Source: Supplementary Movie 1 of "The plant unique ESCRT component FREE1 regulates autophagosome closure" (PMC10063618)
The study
The authors use Arabidopsis seedlings, live imaging, electron tomography and biochemistry to ask what FREE1, a plant-specific ESCRT protein, does in the formation of autophagosomes, the double-membrane structures of autophagy.

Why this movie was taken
It is the control for a companion movie of FREE1-depleted plants. The movie list calls the plants Col-0 (wild type); the main text describes the control as DEX::RNAi-FREE1 plants without dexamethasone, so FREE1 is not knocked down. The exact line is therefore unsure. Autophagy was induced (probably with BTH; not stated for this movie). Green is most likely YFP-ATG8e, a marker of autophagosomal membranes. Single panel of live fluorescence imaging; the arrow marks one structure, apparently the one enlarged in the top-right inset. The printed clock runs from 0 to about 2 min 35 s (last field apparently video frames). Scale bar 10 µm. Tissue is not stated for the movie, probably root.

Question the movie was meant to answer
How do the shape and brightness of an ATG8e-labelled structure change over time when FREE1 is present?

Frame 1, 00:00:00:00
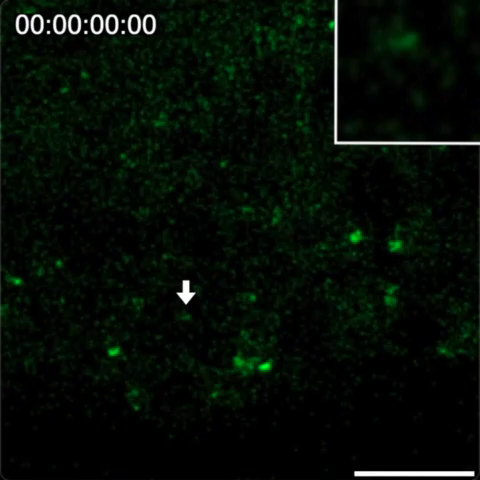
These plant cells are responding to an autophagy-inducing treatment by building autophagosomes, double-membrane sacs that enclose cytoplasm and carry it to the vacuole. From other work, each begins as a phagophore, a cup-shaped membrane fed by ATG9 vesicles and by lipid transfer from the ER. The conjugation machinery attaches ATG8 to phosphatidylethanolamine in this membrane, so ATG8e, probably the YFP-tagged marker here, accumulates as the phagophore expands. The rim must then be sealed by membrane scission, a job for ESCRT-III. FREE1, a plant ESCRT protein, may act at that step, and this control, with FREE1 present, shows the normal course against which its loss can be judged.

At the start, autophagy is already under way and unsynchronised: several bright ATG8e bodies, roughly 1 µm across, stand out from a weak, grainy signal that is probably unconjugated cytosolic ATG8e plus detector noise. The arrowed structure is much dimmer, a short bar under 1 µm long with no visible ring or lumen. It is probably a young phagophore with little ATG8e yet, though a larger one only grazing the focal plane would look similar. Whether it gains ATG8e and curves into a ring will help separate these, but light microscopy cannot directly show that the rim has sealed.

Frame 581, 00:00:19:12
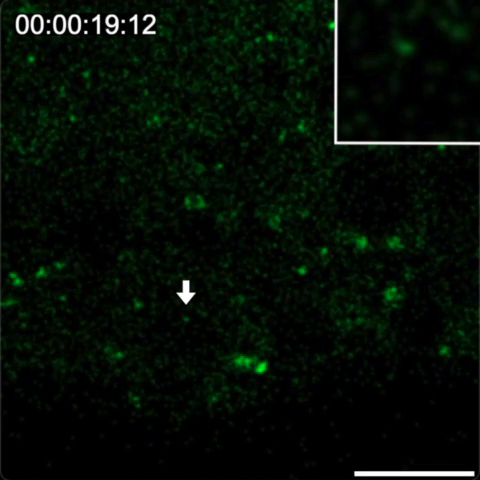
The arrowed structure has not measurably gained ATG8e in 19 s. It remains faint and well under 1 µm, now a compact spot rather than a bar, and nearly disappears into the background at times. The first note's bar shape is therefore not a dependable sign of a phagophore. It may still be a very early one with few ATG8e molecules, but slight movement through the focal plane, or detection noise, would give the same flicker.

Elsewhere, a larger ATG8e structure appears above the arrow from about 6 s, looks elongated at 13 s and is ring-like, about 1.5 µm across, by 19 s. Plant autophagosomes are known to take minutes to build, so this is probably an existing phagophore or autophagosome drifting or turning into view. Most bright bodies stay nearly in place, while one at the lower left fades, probably by leaving focus, since neighbouring bodies keep their signal.

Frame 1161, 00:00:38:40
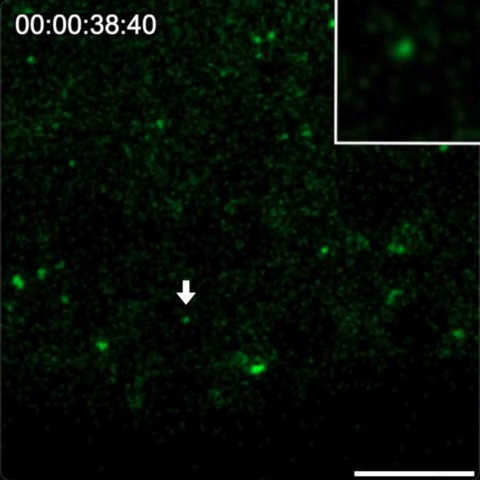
The arrowed site has begun to gain ATG8e. The spot flickers strongly from one exposure to the next, so no single bright or dim moment counts for much, but averaged over several seconds its total signal about doubles between 15–20 s and the end of this interval, without the spot moving away. A gain that builds for nearly 20 s at one place fits ATG8e being conjugated onto a small phagophore held there, perhaps at the ER as in other systems. Its width stays near 0.5 µm, about what an unresolved point would give, so this suggests recruitment but shows nothing yet about cup shape or closure. A slow shift into focus could also produce it.

The process is not confined to the arrow: a pair of faint ATG8e bodies near the top edge also brightens slowly. Other bodies go the opposite way. Two large ones at the right lose nearly half their signal, and the ring-like body above the arrow persists as a blurred patch to about 30 s, then shifts sideways and fades. Leaving the focal plane is the simplest reading for that body, though disassembly cannot be excluded.

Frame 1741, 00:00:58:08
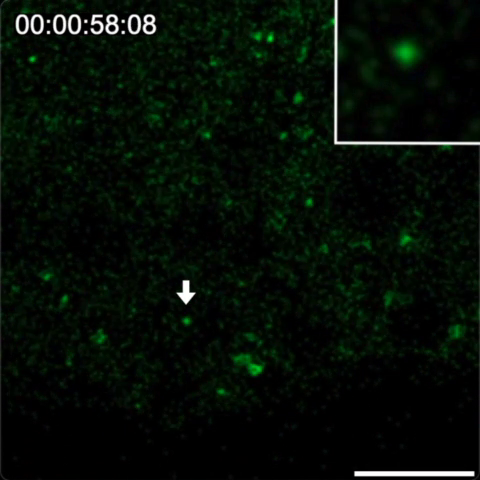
The arrowed structure goes on gaining ATG8e slowly, which strengthens the recruitment reading. Its total signal, averaged over several seconds, rises by about a third over this interval, still at almost the same place. ATG8e is probably being lipidated onto a growing phagophore membrane there, faster than it is removed. The width has barely changed, at about 0.55 µm, so any membrane growth is at the edge of what light can resolve. Brighter moments, such as 54 s, and changes of outline come and go within one exposure and are probably noise rather than a tilting cup. No lumen is resolved, and closure remains untested.

The other sites are out of step with one another. The two bodies near the top edge keep brightening, and a small one below the nearby cluster starts to brighten at about 55 s, while the large bodies at the right and a pair at the left dim. A field-wide gain in signal would not do this; assembly at some sites and loss or movement away at others would, although local focus shifts could contribute. The nearby cluster keeps a compact bright lump with a fainter strand beside it and does not clearly reorganise.

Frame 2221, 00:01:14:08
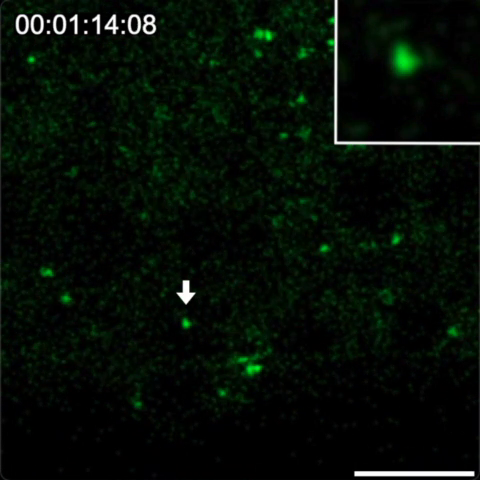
The arrowed phagophore is gaining ATG8e faster than before. Its total signal rises by roughly three quarters over this interval, with a marked brightening at 73–74 s. It also begins to widen measurably, from about 0.55 to 0.62 µm, and looks slightly oval when several exposures are averaged. Signal and size rising together at one place, shifted by only about 0.2 µm, are what a small membrane sheet or cup would show as lipid arrives and ATG8e is conjugated to it. The brief dimmings at 61 and 68 s and the wedge-like outline at 74 s belong to single exposures, so they say little about the membrane. No lumen is resolved, and neither cup shape nor closure is shown.

A general change of focus is a weak explanation, because the dark compartments around the structure, probably vacuoles, keep their places and nearly their sizes, and the left-hand bodies fade while the arrowed one brightens. A local change in depth remains possible. The pair near the top edge also gains ATG8e and draws close together. The nearby cluster still holds its bright lump and thinner strand, which fits clustered autophagosomal membranes better than a single autophagosome.

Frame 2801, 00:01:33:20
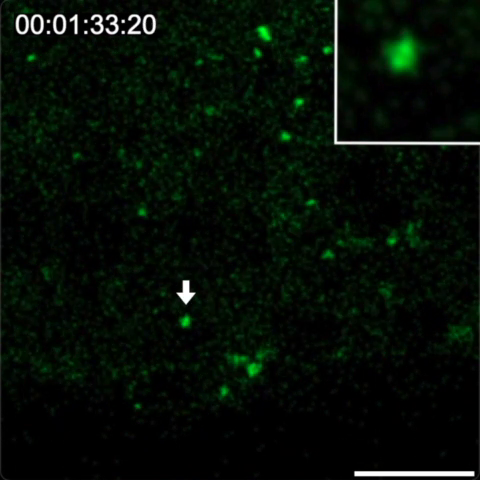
The arrowed phagophore is adding both ATG8e and membrane. Its total signal rises by about 40% over this interval and its half-maximum width from about 0.62 to 0.8 µm, so a larger membrane is being labelled rather than an old label merely spreading out. The brightest points reach the top of the displayed range, so peak brightness says little from here on and the gain may be underestimated. The outline changes with almost every exposure, whereas the averaged shape is a stable, slightly oval, filled body. The two bright patches at 93 s could be parts of a curved membrane or noise; there is still no dark lumen and no evidence on sealing.

Elsewhere, the two brightening bodies near the top edge touch and become one elongated body, through fusion, clustering or rotation. A smaller body farther up keeps brightening as well, so several sites are assembling in parallel. Bodies at the left that began to dim by about 50–60 s are nearly lost by 93 s while these grow, so focus loss or movement away is likelier than bleaching; delivery to the vacuole cannot be told from this.

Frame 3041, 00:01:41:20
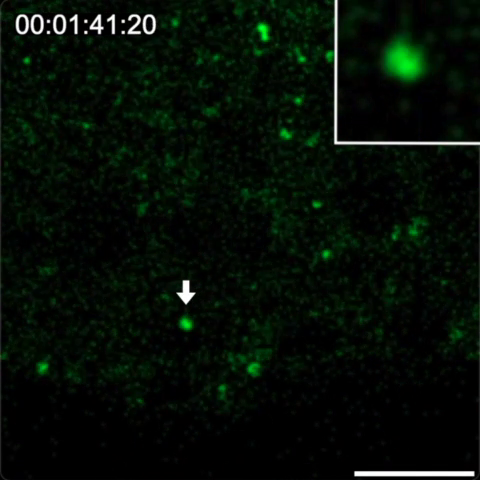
The arrowed phagophore continues to add membrane and ATG8e. In 8 s its total signal rises by about a quarter and its half-maximum width from about 0.8 to 0.9 µm, and the average of many exposures is a full, slightly oval body. This fits a phagophore widening into a cup or nearly spherical sac while ATG8e stays on it. The dip at 96 s and the recovery at 97 s lie within exposure-to-exposure flicker. The interior is as bright as any part, so an open cup cannot be told from a sealed autophagosome, and a lumen may simply be too small to resolve. A faint projection at 100 s, on the side facing the arrow, lasts about one exposure and could be noise or a passing vesicle.

The cluster nearby keeps its compact lump when exposures are averaged, so its C-shaped look at 101 s is weak evidence of a phagophore in section. The top-edge body remains one elongated body and changes angle, which fits rotation. At the lower left another ATG8e body, barely above background at about 90 s, brightens over some 10 s. That is slow for noise but faster than the arrowed structure, so it may be arriving in focus or assembling quickly.

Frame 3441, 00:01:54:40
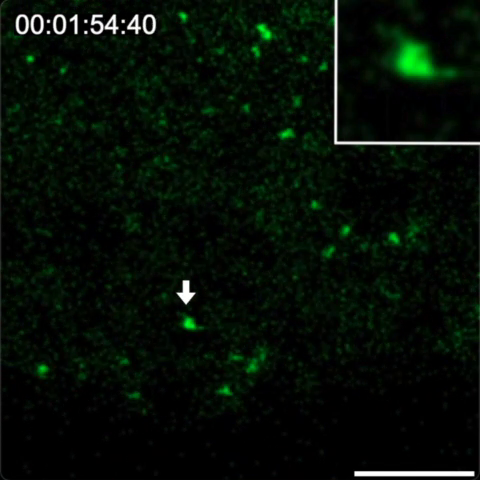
The arrowed phagophore keeps enlarging and is becoming lopsided in the way a cup would. Total ATG8e rises by about a fifth and the half-maximum width reaches about 1.0 µm. The side facing the arrow is now dimmer than the opposite side in most exposures, which fits a cup with its base away from the arrow and a thinly labelled or open mouth toward it. One exposure, at 103 s, shows a U around a darker interior with its gap on that same side. Averaged over several seconds, however, the centre is still the brightest part, so a lumen is hinted at rather than resolved. Uneven labelling of a filled or tilted membrane remains possible, and sealing is not shown.

A thin ATG8e-bearing projection leaves the side facing the arrow at 113 s, and at 114.7 s another, under 1 µm long, extends from the base. They could be membrane tubules, ER-associated edges or passing vesicles; each lasts too briefly to decide. The lump in the nearby cluster changes outline from exposure to exposure without a lasting new shape.

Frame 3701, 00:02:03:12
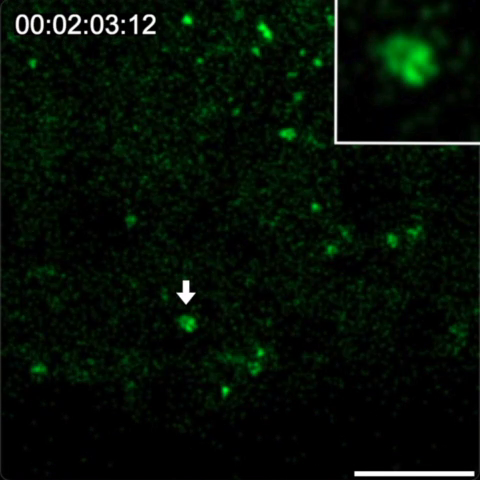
The arrowed phagophore grows into a wider body that is starting to hollow, and it is still gaining ATG8e. The half-maximum width goes from about 1.0 to 1.2 µm and total signal rises by about 17%, while the averaged centre dims. Blur would not add total signal, so ATG8e is probably going onto a larger membrane and label is moving out from the middle of the optical section, as expected when a cup opens around unlabelled cytoplasm. The side facing the arrow is dimmer than the base in nearly every exposure, which strengthens the idea of a mouth, or a poorly labelled edge, on that side. The loop-like outline at 120 s and the compact one at 121 s are single exposures. Sealing is not shown.

The thin extension from the base is gone by 116 s, so it was not a stable tubule. On the side facing the arrow a projection shows again at about 119 s, near where one was seen at 113 s. Coming back at one edge makes pure noise less likely there; an extending rim, an ER contact or repeated vesicle contacts could each explain it. Farther up, another ATG8e body also continues to widen, so growth is not unique to the arrowed structure.

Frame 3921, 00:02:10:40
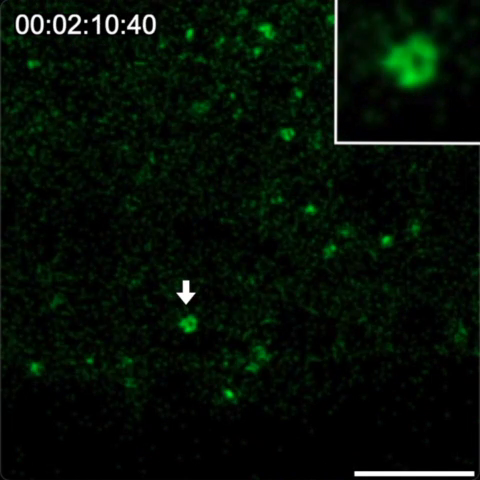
The arrowed phagophore is still growing and now has a partly hollow form. Total ATG8e rises by about a tenth over this interval and the half-maximum width reaches about 1.25 µm, so membrane and marker are both still being added, though ATG8e more slowly than before. The averaged centre is no longer brighter than the zone around it. Rings around a dark lumen about 0.3 µm wide show at 128.8 and 130.4 s. This is expected when marked membrane surrounds unlabelled cytoplasm and the focal plane cuts through the middle. The filled, notched and angular shapes between the rings change from exposure to exposure, mostly faster than a membrane is likely to remodel, so noise and slight tilting probably account for them.

The side facing the arrow stays dimmer than the base in most exposures, so an open or nearly closed cup fits better than an evenly labelled sac. A closed outline in one plane does not prove a sealed rim, because a cup cut across its axis also gives a ring. Another ATG8e body farther up, which began under 0.5 µm wide and is now nearly 0.9 µm, also looks hollow at 130 s. At least two sites have therefore gone through a similar expansion.

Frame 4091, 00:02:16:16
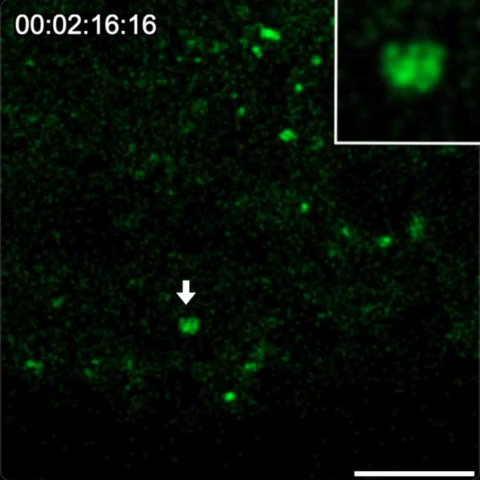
The arrowed phagophore keeps widening while its ATG8e signal levels off. Its labelled area grows by nearly a tenth, to about 2.5 µm², but total signal rises by only a few percent. Membrane supply may therefore be continuing after most ATG8e has been loaded, or part of the curved membrane may now lie outside the optical section. Its outline still changes in every exposure: ring-like at 132 s, lobed at 133 s, filled at 134 s, and wide with a notch facing the arrow at 136 s. Changes this quick are mostly noise or slight tilting, not repeated opening and closing.

The averaged body remains dimmer on the side facing the arrow and brighter at its base, matching the notch at 136 s. That persistent asymmetry favours an open or unevenly labelled cup over a settled, evenly labelled sac, although two adjoining bodies cannot be wholly excluded. The hollow body farther up also keeps changing outline, so a ring seen at one moment is weak evidence of completion there too.

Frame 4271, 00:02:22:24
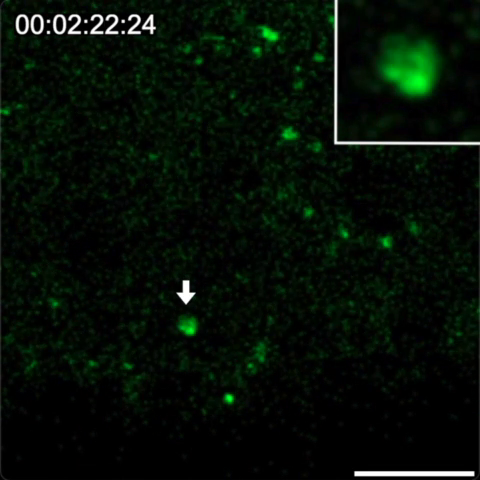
The arrowed phagophore is probably a cup that is still spreading slowly. Its labelled area continues up at about 0.03 µm² per second, and its half-maximum width is near 1.35 µm, while total ATG8e is almost level. The same amount of marker therefore covers more membrane in this optical section. The centre keeps dimming, so the body is becoming more hollow. At 141 s it forms a clear U, with two arms joined by a continuous base around a dark lumen and the gap facing the arrow. The average of the last few seconds has the same form, and the arrow-facing side is dimmer than the base in almost every exposure. This is stronger support for a real mouth on that side than any single exposure, and the joined base weakens the idea of two adjoining bodies.

A faint projection shows on that same side at about 137–139 s, in the position seen earlier. It may be an edge of the phagophore that tubulates or touches another membrane, but that is a guess. By 142 s the lumen looks filled and the base carries a bright patch, which tilting, noise or an attached vesicle could all give in one exposure. Sealing is not shown.

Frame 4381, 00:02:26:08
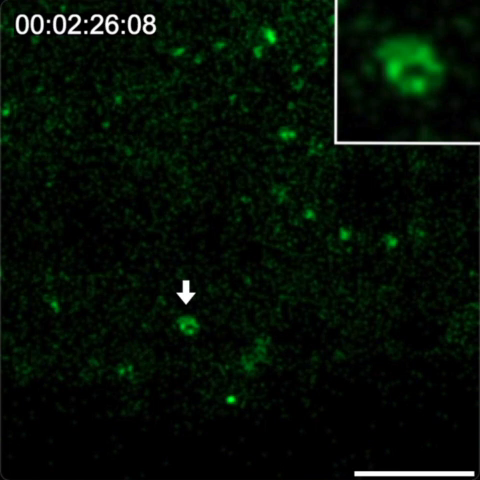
The arrowed phagophore now encloses a distinct pocket of unlabelled cytoplasm, and its growth is slowing. Averaged over this interval, ATG8e is brightest in a zone about 0.35 µm from the centre and dimmer in the middle, so the hollow form no longer depends on single exposures. Total ATG8e is level and the width changes little, as expected if lipidation and loss are now near balance. At 146 s the body looks like a ring about 1.8 µm across its outer edge, with an off-centre lumen roughly 0.5 µm across.

That ring is one exposure and its label reaches the side facing the arrow, yet the average still leaves that side the dimmest, at about half the brightness of the base. An almost closed cup with a thin or open edge there fits both observations; a sealed sac with uneven ATG8e would too. One optical plane cannot show whether the rim has drawn together. The bright base patch of 142 s is not prominent at 146 s, so it does not show lasting local ATG8e addition.

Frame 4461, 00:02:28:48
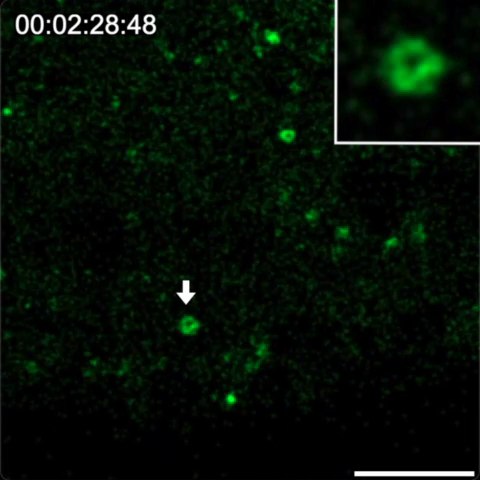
The arrowed autophagosomal membrane has a hollow, nearly closed outline with ATG8e around a pocket of cytoplasm, and it is probably no longer growing much: total signal and labelled area stay level over these few seconds. Its outline is mottled and angular through 147 s, rounder at 148.3 s, and a clear ring about 1.6 µm across at 148.8 s with a lumen near 0.4 µm. The ring itself is one exposure, but the averaged centre is now clearly dimmer than the surrounding band, so the lumen is real. The side facing the arrow is still the dimmest part of the band, though the contrast with the base is weaker than before. The edge may be drawing together, or turning; with only a few exposures neither is shown. A late-stage cup or a completed sac would both fit, and sealing remains untested.

The ring comes and goes within about half a second on the printed clock, too fast for repeated opening and closing to be likely; tilting or noise is probably responsible. A body farther up, which also started as a small spot, is a ring at 148.8 s as well. A chance focus shift may have helped reveal both lumens, but more than one membrane here has reached a hollow form.

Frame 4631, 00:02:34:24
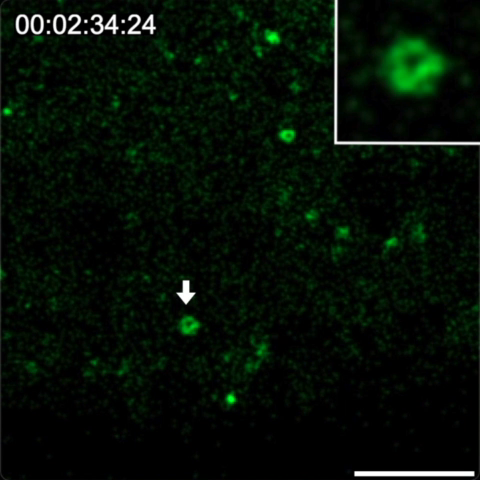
The movie gives no new information about the autophagosomal membrane here. From 148.8 to 154 s the ATG8e ring, the other hollow body and even the grain of the background stay the same, whereas live noise would change. The last image is being held while the clock runs on, so the unchanged ring is not evidence that the membrane has stabilised or sealed; that final ring rests on one recorded moment.

Over about 149 s with FREE1 presumably present, the arrowed structure went from a faint, unresolved spot to a hollow body about 1.6 µm across, and its total ATG8e signal rose more than tenfold. The rise was gradual and the widening sped up before levelling, whereas a finished sphere drifting steadily into focus would widen fastest at first. This fits a phagophore gaining ATG8e, expanding and curving around cytoplasm, although a local change of depth may have contributed. The side facing the arrow stayed dimmer than the base from about 100 s, so an open or thinly labelled edge is as likely as a closed rim. Rim scission, and FREE1's part in it, cannot be judged from this control alone; they need the depleted plants and electron tomography.

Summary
After an autophagy-inducing treatment, plant cells build autophagosomes. From other work, a phagophore expands with lipid from the ER and ATG9 vesicles, carries lipidated ATG8, curves around cytoplasm and is sealed by membrane scission. FREE1 has been proposed to bring ESCRT-III to that step in Arabidopsis (PMC11187125). Here the arrowed structure, probably a phagophore marked by YFP-ATG8e, is a faint, unresolved spot for about 20 s. Its ATG8e then rises gradually, about doubling by 40 s and reaching more than ten times its starting total by about 130 s, after which it is nearly level. Its half-maximum width stays near 0.5 µm until about 50 s, then grows to about 0.6 µm at 74 s, 0.9 µm at 101 s, 1.2 µm at 123 s and 1.45 µm by 146–149 s. From about 100 s the side facing the arrow is dimmer than the base, and from about 125–145 s the centre becomes hollow. Single exposures switch between cup, filled and ring forms, mostly through noise and slight tilting. The last recorded image, at 148.8 s, is a ring and is then held. Another body farther up grows from under 0.5 to about 1 µm, and a pair near the top edge brightens and joins, while several bodies bright at the start fade. Autophagy is therefore unsynchronised.

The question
The movie answers partly. With FREE1 presumably present, an ATG8e-labelled structure changes from a faint spot (0 s) to a bright, compact body (74 s), a larger lopsided body (114 s), a cup-like form open or dim toward the arrow (141 s) and a ring (148.8 s, held to 154 s). Total brightness rises steadily until about 130 s; peak brightness is a poor guide because the display saturates and the label spreads out. Area keeps growing to about 143 s. This fits ATG8e recruitment, expansion and curving into an almost closed or closed sac. In the companion FREE1-depleted movie, the followed body is already a persistent C when it becomes clear, so its early growth is not shown for comparison. The single focal plane, flicker, one closely followed structure, and a clock that simply matches playback limit certainty about shape and true rates. Rim sealing and any need for FREE1 are not shown.

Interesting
1. The phagophore stays within about 1 µm of its starting site. It may be tethered to the ER or cytoskeleton. The position is clear; the tether is a guess. Imaging ER and actin markers together with ATG8e, then disrupting actin or ER contacts, would test it.

2. Total ATG8e levels off at about 130 s while the labelled area keeps growing for another 10–15 s. Membrane supply may outlast ATG8 lipidation, ATG8e may be removed as fast as it is added, or more of the membrane may curve out of the optical section. Confidence is moderate for the plateau and low for the cause. Fast volumetric imaging of total ATG8e with a lipid-transfer marker such as ATG2, plus FRAP, would help.

3. Thin ATG8e-positive projections appear briefly on the side facing the arrow at about 113, 119 and 137–139 s, the same side that stays dim, and once from the base at 114.7 s. They could be an unstable rim, short tubules, ER contacts or passing vesicles. Confidence is low to moderate, since each is faint and short-lived. Faster imaging with ATG9 and ER markers, and correlative electron tomography, could show whether they are continuous with the phagophore.

